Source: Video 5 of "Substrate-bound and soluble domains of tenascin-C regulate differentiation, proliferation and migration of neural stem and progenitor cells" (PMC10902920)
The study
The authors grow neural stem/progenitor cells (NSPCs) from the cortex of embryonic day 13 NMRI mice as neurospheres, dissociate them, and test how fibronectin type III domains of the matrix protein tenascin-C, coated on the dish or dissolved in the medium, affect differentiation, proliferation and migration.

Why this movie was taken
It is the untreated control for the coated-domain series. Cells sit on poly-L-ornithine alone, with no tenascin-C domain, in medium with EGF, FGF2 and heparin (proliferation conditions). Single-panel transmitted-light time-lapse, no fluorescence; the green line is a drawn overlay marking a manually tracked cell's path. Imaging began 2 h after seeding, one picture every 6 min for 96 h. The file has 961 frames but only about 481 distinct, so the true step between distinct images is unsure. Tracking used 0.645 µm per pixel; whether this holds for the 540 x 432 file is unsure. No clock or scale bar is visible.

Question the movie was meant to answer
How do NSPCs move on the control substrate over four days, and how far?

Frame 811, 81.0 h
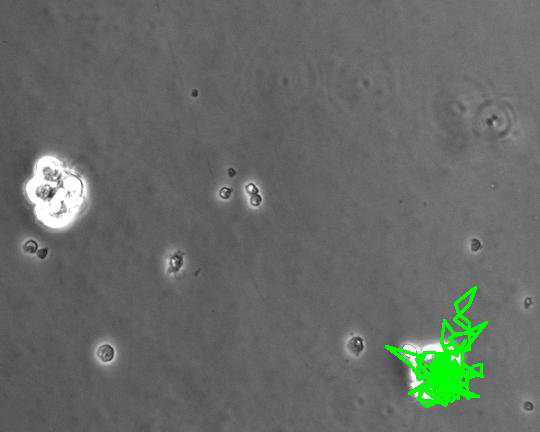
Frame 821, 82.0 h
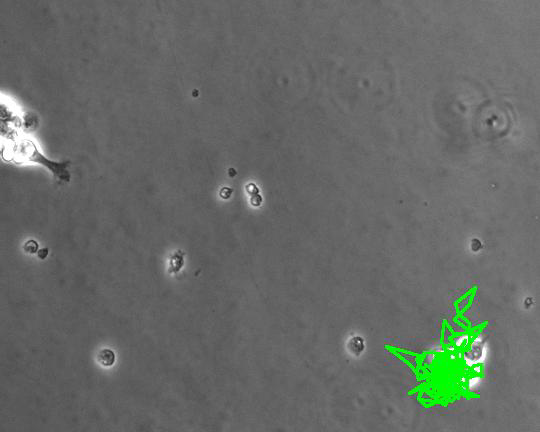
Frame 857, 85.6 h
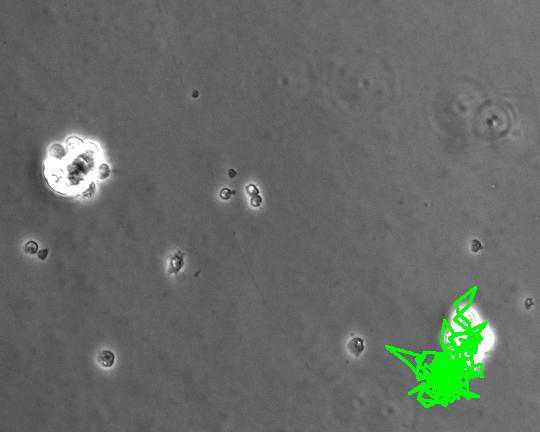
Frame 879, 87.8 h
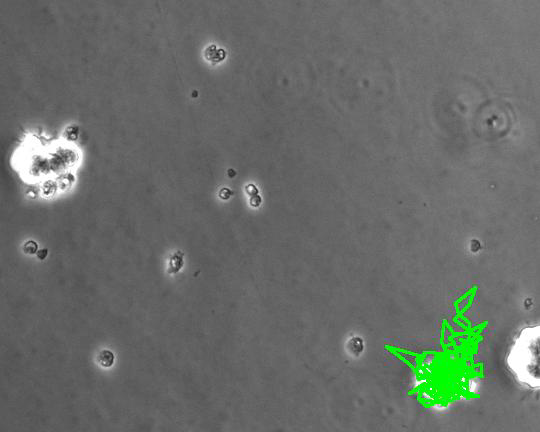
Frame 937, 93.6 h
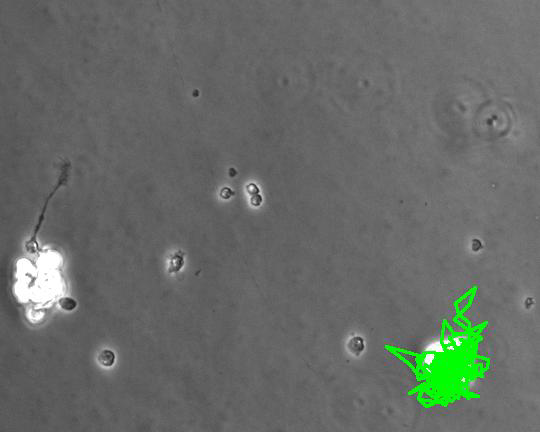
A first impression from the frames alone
The merged cluster swings for 16 h around a substrate foot planted at the old trio's home site. Frames: each time the mass moves off (79.8, 81.2-82.6, 88.8-93.6, 94.4, 95.5-96.0 h), a splayed, fringed foot is exposed within about half a cell diameter of the same spot. It is joined to the mass by a stalk that lengthens, thins, shortens and reorients. Knowledge: poly-L-ornithine is uniform and carries no specific integrin ligand, so one strongly preferred spot is unexpected. Inference: a long-resident cell has made a durable local adhesion, perhaps on matrix it secreted (neural progenitors and radial glia are known to make tenascin-C and other matrix), and it tethers newcomers that lack one. If so, the control dish may not stay free of matrix cues, which matters for a baseline in a tenascin-C study. The foot is hidden between exposures, so one lasting contact is not proven.

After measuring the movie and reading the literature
Stem-cell clump repeatedly seen leashed to one spot
On a plain control dish, one clump of mouse neural stem cells swung about for some 16 hours, and in each of five episodes when it moved clear a thin stalk was seen joining it to a frayed foot at nearly the same place.

The tests that would settle the cause cannot be run on this movie: nothing tells original cells from newcomers, nothing marks adhesions or matrix, and the foot is hidden for long stretches, including about 5.6 h between frames 831 and 887.

What is seen is this. Three cells held one place for two days (centroid spread under 2 px). At about 75 h a mobile cluster joined them. Afterwards the mass swung widely, and in 5 of 5 episodes when it moved well clear, a stalk ending in a dark, frayed foot lay about 8 px from the trio's centre. The stalk lengthens to about 80 px, thins, shortens and turns. In the longest exposure, frames 887-945, the foot is in view almost throughout. Drift is below 1 px.

The measurements are weaker than the pictures. Dark material was present at the site in 25 of 25 clear frames, but three of these show only faint marks, and the random discs (7% positive) were not matched for nearby haloes. A wide search put the tip at the site in 16 of 90 detections; most others were edges and halo, and I chose the 16 knowing the site. Displacement levels off at 38-54 px, but free clusters in Video 10 are no faster at lag 5, one of three also ended at 52 px, and the plateau omits the widest swings.

The best reading is mechanical: a cell, or a few, kept a lasting contact and the loosely attached mass hung from it. That the anchor is an original resident is plausible only; the first clear foot appears about 5 h after the merger. Secreted matrix is not shown. Its one hint is a Video 8 cluster that twice left home with no visible leash and returned, under the drawn track. Newcomers may have feet too: another appears at frame 957.

A fixed foot was seen in 0 of 5 other movies. Compact home tracks are seen in 3 of 5 (Videos 1, 3, 8), but late in Video 10 the track is compact too, so confinement alone does not imply a leash. In Video 3 roaming began after a merger, not after a seen release.

Figures 10 and 11 and the passages read give distance per day and star tracks, with no mention of a foot. Footprint-based confinement is known in other cells. What is left is one clear example of a leashed cluster.

Times assume 481 distinct images span 96 h.

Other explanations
(a) Matrix or residue at the site makes feet re-form there (first reader's inference): about 20%. For: in Video 8 one cluster left its home twice with no leash visible and came back twice (about frames 681 and 721); covered periods allow re-formation. Against: green overlay hides that site; one cluster; in the main movie the foot is present at all five clear exposures, so re-formation is not required.

(b) Dish defect or optical feature: about 5%. For: faint rings just right of the foot. Against: similar rings elsewhere hold no foot, and the foot changes shape and turns with the stalk.

(c) Chance: a roaming cluster's transient feet happened to fall there: about 8%. For: weak displacement contrast; mass has other feet (frame 957); Video 10 feet are common. Against: five exposures at one site, while Video 10 feet move or vanish.

(d) Drift or repeated frames: about 2%; drift <1 px, no duplicate kept frames.

That the foot tethers newcomers that lack one is not supported (second foot at frame 957).

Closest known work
Nearest opened: PMC8257581, MDCK and other cells deposit fibronectin/laminin footprints and stay within visited areas. Same: a cell-made home range. Differs: single spread cells on fibronectin patterns, no leash. PMC9013340 (opened): same laboratory, adult NSPCs with and without tenascin-C on poly-D-lysine, time-lapse; loss gives longer neuroblast tracks; no leashed clusters in passages read. Abstract openings only: PMC5118728 (poly-L-ornithine and NSPC migration), PMC10431708 (anchored fibroblast tracks as spatial memory), PMC9974232 (radial glial endfeet). Left as new: one example of a progenitor cluster leashed by a foot and stalk at its founders' seat on poly-L-ornithine.

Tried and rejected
Drift and frame repetition as causes. Automatic tip search as proof: only 16 of 90 detections at the site. Video 8 follower locked on the green overlay; its distances are discarded and returns read by eye. The seeming stalk of the main movie's second cluster at frame 627 is the drawn track. Video 3 as a repeat of the fixed foot: feet at several positions. Video 3's change from a 31-px plateau to 214 px at lag 40 as proof of anchor loss: no anchor release was seen, and it followed a merger that roughly doubled cluster area (7,344 to 14,215 px).

